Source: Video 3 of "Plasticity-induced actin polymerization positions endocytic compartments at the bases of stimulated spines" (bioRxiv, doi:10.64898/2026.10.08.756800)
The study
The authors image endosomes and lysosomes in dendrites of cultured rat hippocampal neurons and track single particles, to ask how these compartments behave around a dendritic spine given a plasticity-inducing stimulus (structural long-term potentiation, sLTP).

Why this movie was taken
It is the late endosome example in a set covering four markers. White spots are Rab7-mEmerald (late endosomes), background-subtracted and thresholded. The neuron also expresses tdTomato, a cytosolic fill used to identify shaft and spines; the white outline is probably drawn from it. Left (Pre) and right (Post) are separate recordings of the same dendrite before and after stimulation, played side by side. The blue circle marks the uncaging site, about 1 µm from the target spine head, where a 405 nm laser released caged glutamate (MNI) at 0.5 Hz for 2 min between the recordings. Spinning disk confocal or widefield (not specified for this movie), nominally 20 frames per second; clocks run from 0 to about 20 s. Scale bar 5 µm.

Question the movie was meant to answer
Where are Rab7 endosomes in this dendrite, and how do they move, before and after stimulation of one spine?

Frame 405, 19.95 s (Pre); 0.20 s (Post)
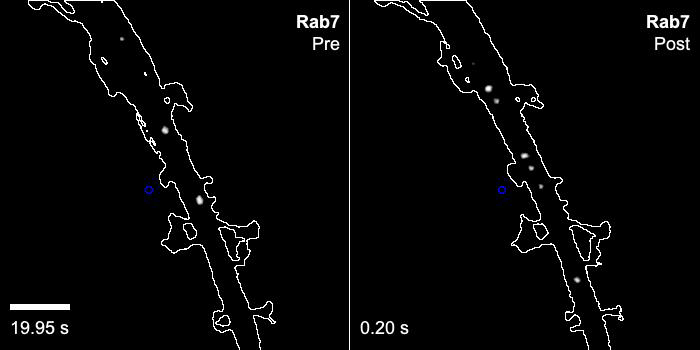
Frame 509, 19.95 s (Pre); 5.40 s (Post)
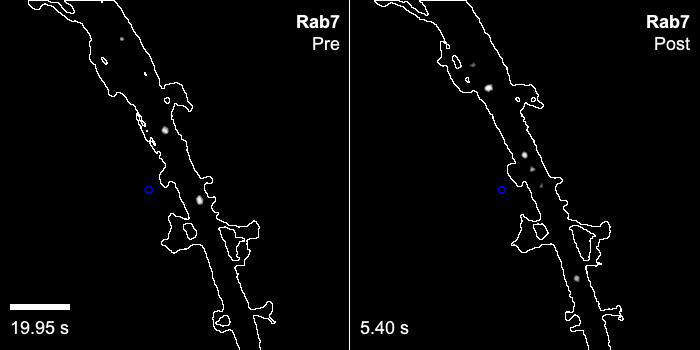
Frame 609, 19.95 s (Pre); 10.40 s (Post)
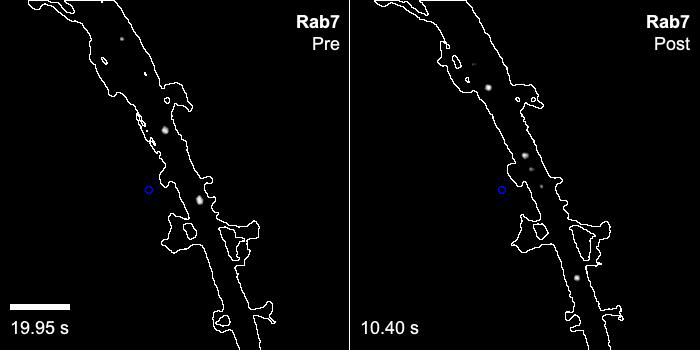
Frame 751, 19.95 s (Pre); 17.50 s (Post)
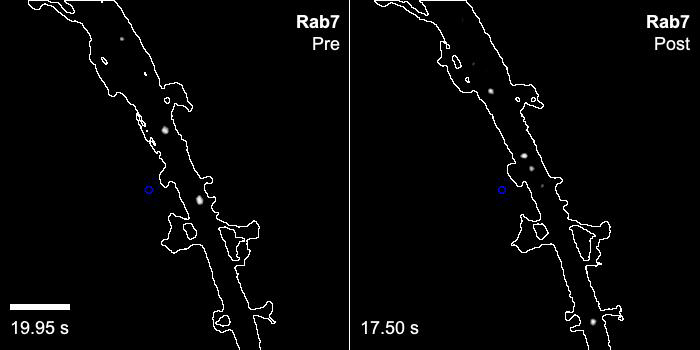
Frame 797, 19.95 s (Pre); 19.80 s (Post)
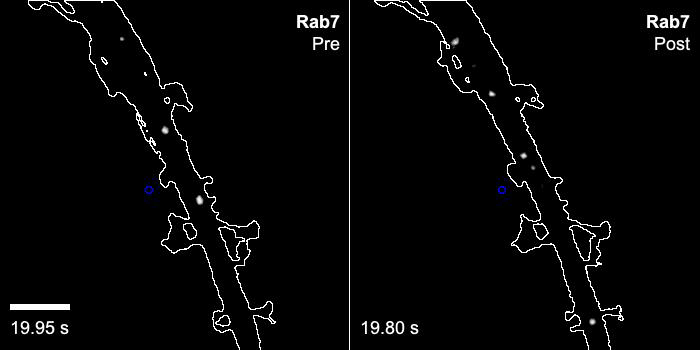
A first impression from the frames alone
Three late endosomes hold still beside the stimulated spine for nearly 20 s while others move. Seen: three Rab7 endosomes, spread over about 3 µm on the central and somatic side of the target's base, shift by only about 0.1-0.2 µm, apart from threshold flicker in the faintest. Other endosomes in the same recording run several micrometres. Before stimulation, endosomes passed this stretch or paused and restarted. Inference: local anchoring (for example on actin), local loss of motor engagement, or microtubule change near the spine. The cause is open because their arrival was not recorded, and the dim endosome in the thick shaft also stayed within about 0.6 µm for most of Pre without any stimulation.

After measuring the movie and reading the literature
Late endosomes stay parked beside a stimulated spine
After one synapse on a nerve cell branch was stimulated, three small sorting compartments stayed almost still beside it for 20 seconds, which is the main result the source paper already reports and draws for this very branch.

Late endosomes normally shuttle along dendrites on microtubules. The finding is that after one spine is stimulated, three sit still beside it. What this movie cannot test is why: it has no actin signal, no drug, no record of arrival, and only one dendrite.

The observation holds. All three Rab7 spots within 2 µm of the uncaging mark stay put in Post, with RMS spreads of 0.043, 0.075 and 0.088 µm over 20 s. The same tracker follows another endosome moving 4.6 µm in the same recording and Pre endosomes moving 7-9 µm. In Pre nothing stayed still in this stretch throughout; one endosome crossed it, paused for several seconds and left. Drift is excluded as the cause of any shared movement of 0.03 µm or more.

Several measurements limit the claim. Two other Post endosomes, 8-10 µm away, were also nearly still. Of three other stimulated movies, all have at least one still organelle at the target but only one has a group of three. The single mock movie has one endosome near its target that was still in Pre and mostly still in Post, and a group of three still endosomes elsewhere before any laser. In the Rab4 movie one endosome already rested near the target for about 10 s before stimulation. Stillness in one dendrite therefore does not prove an effect of the stimulus.

The paper supplies that proof, and it is its central result. Figure S3A draws this same dendrite with the same three endosomes as red tracks. Over nine dendrites per marker, Rab7 active transport falls, most at the base, and more endosomes lie there. Mock stimulation does not do this. Endogenous, antibody-labelled organelles also concentrate at the base. Latrunculin A blocks the effect, jasplakinolide reduces transport, shaft actin rises over about 20 µm, and the state is present at 30 minutes. The first reader's leading guess, local actin-dependent holding, is thus supported by the paper's data and only inferred for these three endosomes.

Earlier papers found the same principle for GluA1 vesicles (PMC11326776) and for lysosomes at actin patches (PMC6669925). One small extra remains: the three show no shared frame-to-frame jitter, arguing against one rigid scaffold, though two of them do correlate at 2 s. It is one dendrite near the localisation limit. I conclude that the observation is real, rightly read, and already reported.

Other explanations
1. Chance group of idle endosomes, about 15% for this dendrite. For: three still Rab4 endosomes in one 4 µm window, away from the target, in the mock dendrite before any laser, equally tight; still organelles elsewhere in Post. Against: the paper's counts over 9 dendrites per marker. Not testable in one dendrite.
2. Focus, stage or display artefact, under 2%. Against: others move in the same frames; no shared jitter of 0.03 µm.
3. Laser damage, under 3%. Against: mock without MNI keeps transport in the paper (n = 5-6); transport continues in this dendrite.
4. Same endosomes already parked before uncaging. Against: none was still at these places in Pre. Endosomes near -3 and +3 µm at the end of Pre may have moved in; not testable across the gap.
5. Motor release or microtubule change without actin. Latrunculin and jasplakinolide favour actin; motor release downstream of actin is not excluded and cannot be tested here.

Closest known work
Nearest: the source preprint 10.64898/2026.10.08.756800 (opened): same result, same dendrite, same three endosomes. Nothing of substance is left as new.
PMC11326776, Wong et al. eLife 2024 (opened, passages): GluA1 vesicles confined near stimulated spines by shaft actin, independently of myosin. Differs in cargo.
PMC6669925, van Bommel et al. EMBO J 2019 (opened, passages): lysosomes stall at actin patches, often at spine bases; barrier plus myosin Va tether. Differs: no single-spine plasticity stimulus, lysosomes not Rab7 endosomes. It cites Goo et al. 2017 for lysosomes stalled at spine bases on local stimulation (not found by search, not opened).
PMC10914971 and PMC10035078: abstracts only, not opened; BDNF mRNA confinement under spines, and dynein-driven dendritic late endosomes.

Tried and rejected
Full independence of the three: rejected as too strong after shifted-series tests found B-C correlations at 2 s. 'Absent in mock': narrowed, since one mostly still endosome lies near the mock target. Tighter hold near the target than elsewhere: rejected; still spots at -5.2 µm (Video 8), +7.2 µm (Video 2) and -8.9 µm (mock Pre) are as tight. A group of three as proof of stimulation: rejected, since mock Pre has one. The 5 s stillness score for main Pre and Video 2 Pre: discarded, contaminated by fixed outline specks. Tracker limits: bright tracks of at least 5 s or 10 s, identities may swap when spots cross.

